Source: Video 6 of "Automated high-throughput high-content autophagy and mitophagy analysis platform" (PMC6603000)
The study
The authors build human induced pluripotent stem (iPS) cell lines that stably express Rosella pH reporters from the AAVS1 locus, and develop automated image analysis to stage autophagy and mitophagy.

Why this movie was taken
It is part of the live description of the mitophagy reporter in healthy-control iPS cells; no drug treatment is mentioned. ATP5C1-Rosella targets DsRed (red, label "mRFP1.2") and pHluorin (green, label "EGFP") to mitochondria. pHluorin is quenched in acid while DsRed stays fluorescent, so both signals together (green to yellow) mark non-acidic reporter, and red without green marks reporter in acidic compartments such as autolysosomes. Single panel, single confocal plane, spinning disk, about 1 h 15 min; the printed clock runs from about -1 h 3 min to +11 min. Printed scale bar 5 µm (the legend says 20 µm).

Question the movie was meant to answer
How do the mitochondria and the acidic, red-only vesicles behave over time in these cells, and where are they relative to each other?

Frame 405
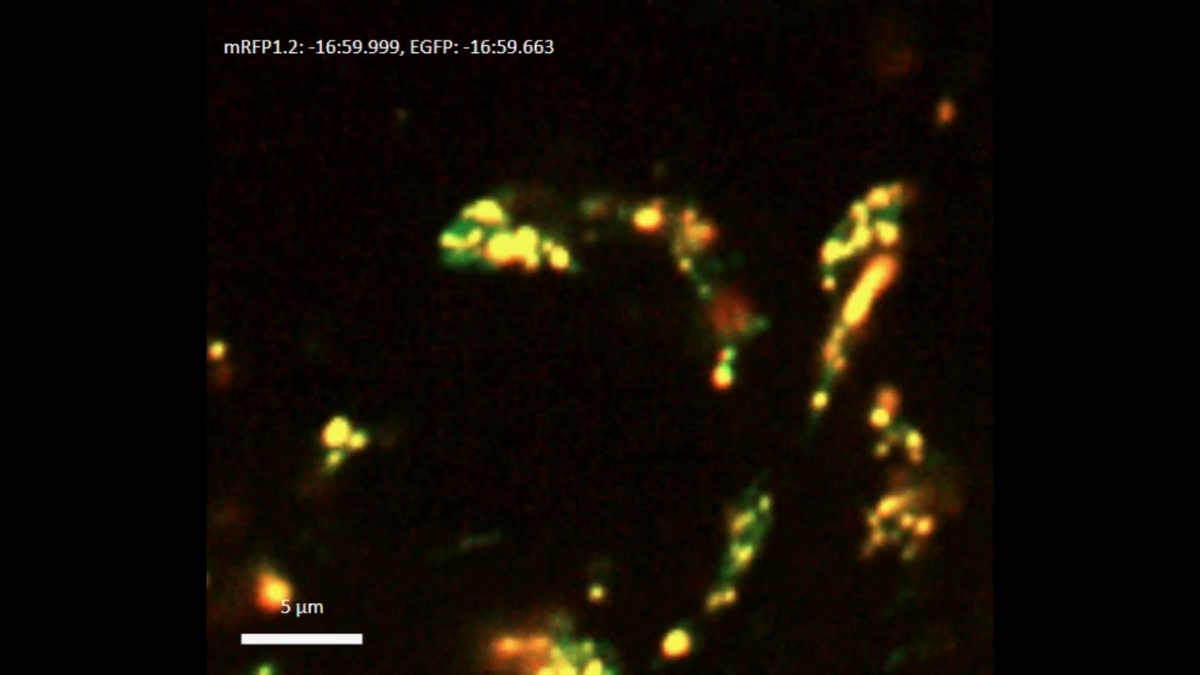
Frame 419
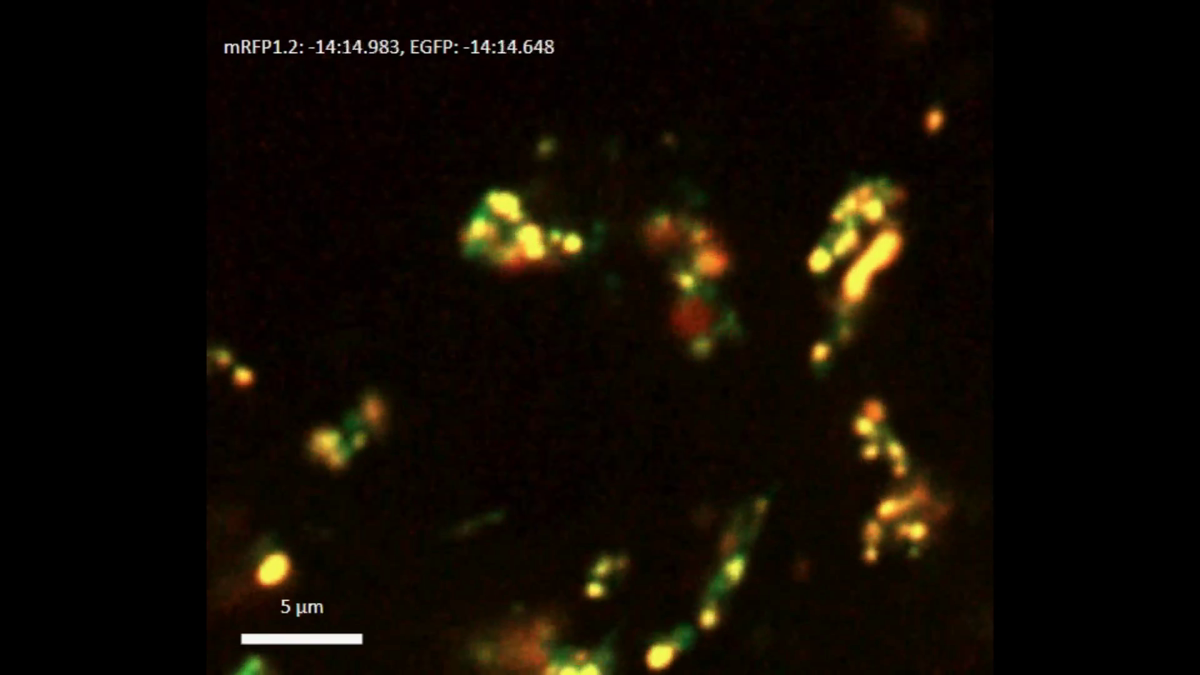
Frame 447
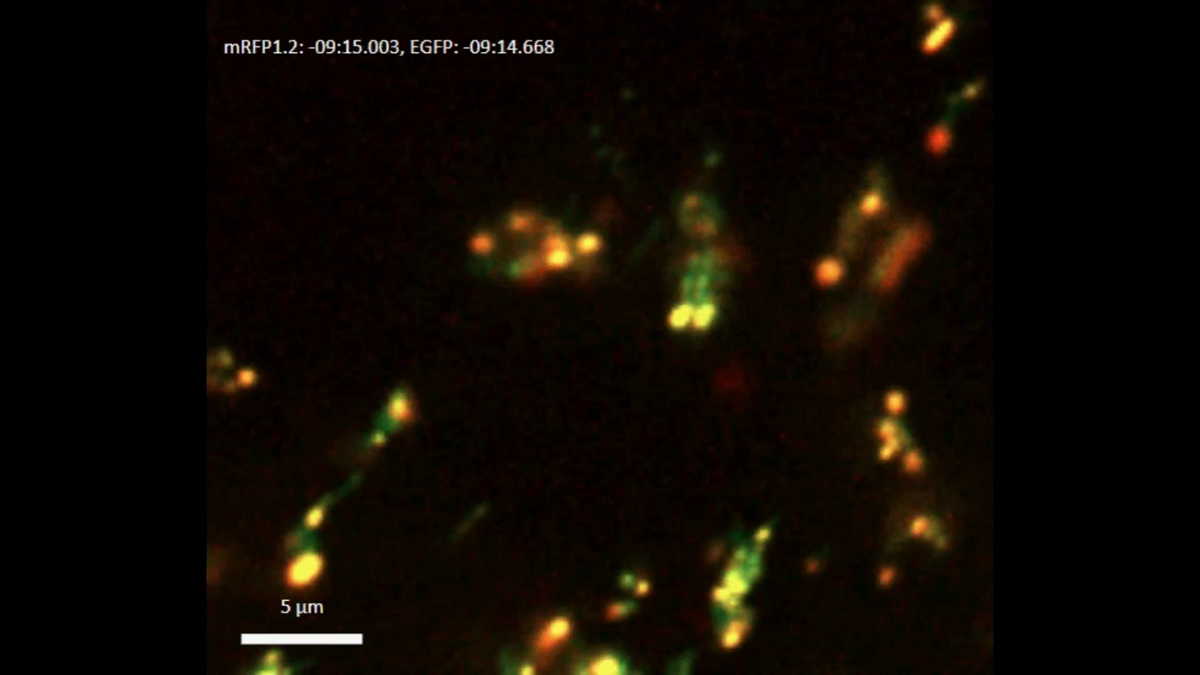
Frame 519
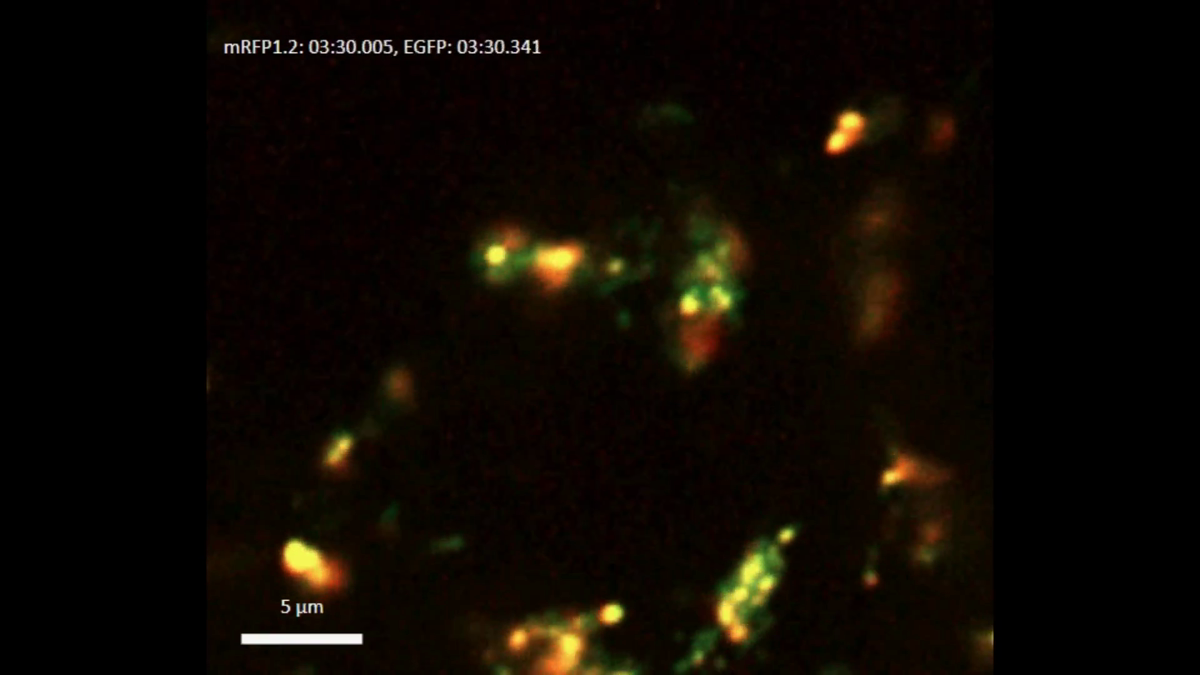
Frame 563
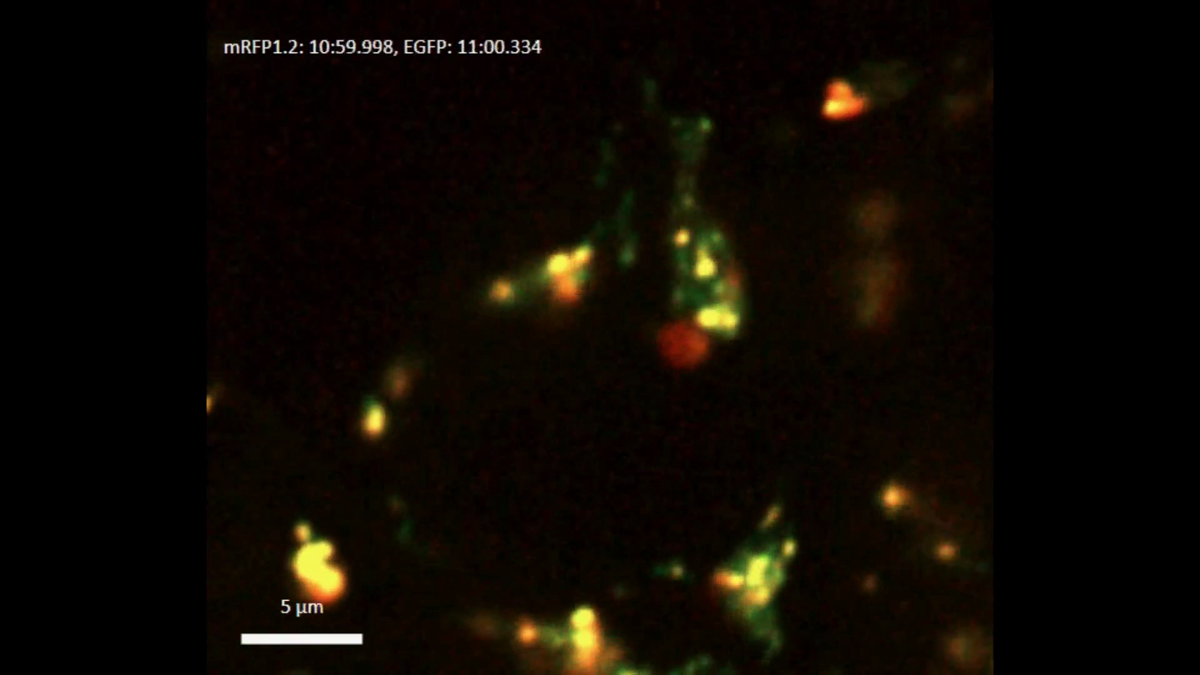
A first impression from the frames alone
A second DsRed-rich body may sit in the same network, so late events may not belong to one acidic vesicle. Seen: around frames 514-519 and 546-563, dim DsRed-rich material lies along the outer side of the network while a separate DsRed-rich body lies beneath or beside its lower end (both are visible at 546). Established: one mitochondrial region can be served by several lysosomes. Inference: the notes chain the late returns, departures and contacts into one compartment. If two acidic bodies alternate through the plane, some of the touch-and-part cycles and the roughly 67 min persistence may be identity swaps. The outer body is blurred, so it could also be a defocused body carrying both signals.

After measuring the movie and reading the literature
The suspected second acidic vesicle also glows green
In 29 of 29 late images of one cell, the dim orange patch beside a mitochondrial network carries green as well as red signal, within the range of other blurred mitochondria in the field, so it is not evidence for a second acidic vesicle, although a hidden one cannot be ruled out in a single plane.

First, what could not be tested: there is no z-stack and no lysosome label, the pixels are compressed display values, and this is one network in one cell. So defocus itself, and what lies above or below the plane, are inferred.

The first reader saw dim red-rich material on the outer side of a mitochondrial network, with another red body beneath it, and asked whether two acidic vesicles had been merged into one history. In this reporter an acidic body keeps DsRed and loses pHluorin; a blurred mitochondrion keeps both.

The patch is real and separate from the lower body at 540-546. Green haze occupies the same place. In 29 of 29 usable distinct images its red-to-green ratio lies between 1.42 and 2.61 (median 1.82); 234 other blurred bodies in the same images have a median of 1.81, and the patch never exceeds their 95th percentile. After subtracting twice the green, the patch leaves no blob in any of 29 images and the lower body does in 28. A red-only disc added at the same spot was found in 24 of 29 images at 20 grey levels and in all 29 at 30. The reader's own refutation criterion, pHluorin in proportion to nearby defocused bodies, is met.

Measurements that lean the other way: the patch is redder than the in-focus network in 29 of 29 images (network 0.79), and redder than half its same-image comparators in 18, less red in 9. Seven comparators have a ratio of 3 or more. A partly acidified mitochondrion would look like this and cannot be excluded.

In the network box, 249 distinct images show no clear red-only body in 72, one in 176 and two in one; from frame 447 never two. In Video S7 the same detector finds at least two in 164 of 223 images, so coexisting bodies are detectable in this culture. The low-zoom parent, Video S5, agrees (outer 1.1-1.7, lower 3.1-27) but is the same recording and weakly registered.

The known vesicle itself drops out while it overlaps the network, for up to 10 images. Its continuous identity over about 67 minutes therefore remains an inference, because of the single plane and not because of the outer patch.

The paper reports kiss-and-run autolysosomes and the ratio principle; Fig 3 adds only lysosome counts and sizes. The patch is best read as ordinary mitochondria coloured orange by blur and display. Nothing new remains beyond that caution.

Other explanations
1) Second acidic body at the outer site (about 4%). For: redder than the in-focus network in 29 of 29. Against: R/G never above 3, 0 of 29 residual blobs, two red-only bodies never seen together after 447. A dim body below about 20 grey levels, or one smaller than the test disc, is not excluded.
2) Extension of the one lower vesicle (about 2%). Against: clearly separate at 534-546, different ratio.
3) Partly acidified or early mitophagic mitochondrion (about 9%). For: raised ratio, 18 of 29 on the redder side. Against: within the range of other blurred bodies in 29 of 29; ratio cannot separate it from defocus.
4) Separate question, identity swaps of the lower red body elsewhere in its history (perhaps 15-20%, a judgement). For: clear detection lapses for up to 10 distinct images (456 to 475, 490 to 508) and gaps with jumps of 120 and 153 px. Against: only one at a time in the box in all but 1 of 249 images; similar area near 2,000 px when clear. Not resolvable in one plane.

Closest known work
PMC6603000 (opened) is nearest: same recording, kiss-and-run autolysosomes, and ratio-based separation of mitochondria from acidic vacuoles. It differs only in not discussing identity or this patch. PMC5670236 (opened at keywords): lysosome-mitochondrion interactions by live SIM with real lysosome labels; the passages seen did not address several lysosomes at one site. PMC7985376 (opened at keywords): mitochondria-lysosome contacts and untethering through TBC1D15 in neurons; no passage found on several lysosomes at one site. PMC9437119 (not opened, search opening only): untethering between lysosomes. Left as new: nothing beyond a caution about this one patch.

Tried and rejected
Outer body as a red-only object (rejected). Lower-tip haze seen beside the departed red body at 475-479 as a second vesicle: R/G 0.6-1.9 at y 330-375, mitochondrial haze. First spike-in test at a fixed position was mostly on dark background and too generous; replaced by a disc at the measured outer peak. A simple R/G>3 cut is weak: 40 added levels passed it in only 52% of images, hence the R-2G test. Frame 511 picked background (R 9) and was dropped. My earlier statement that the in-focus network has R/G of about 1 was not measured then; it is 0.79. Most two-body frames in the whole-field count came from a small orange body near (880,95), outside this network.

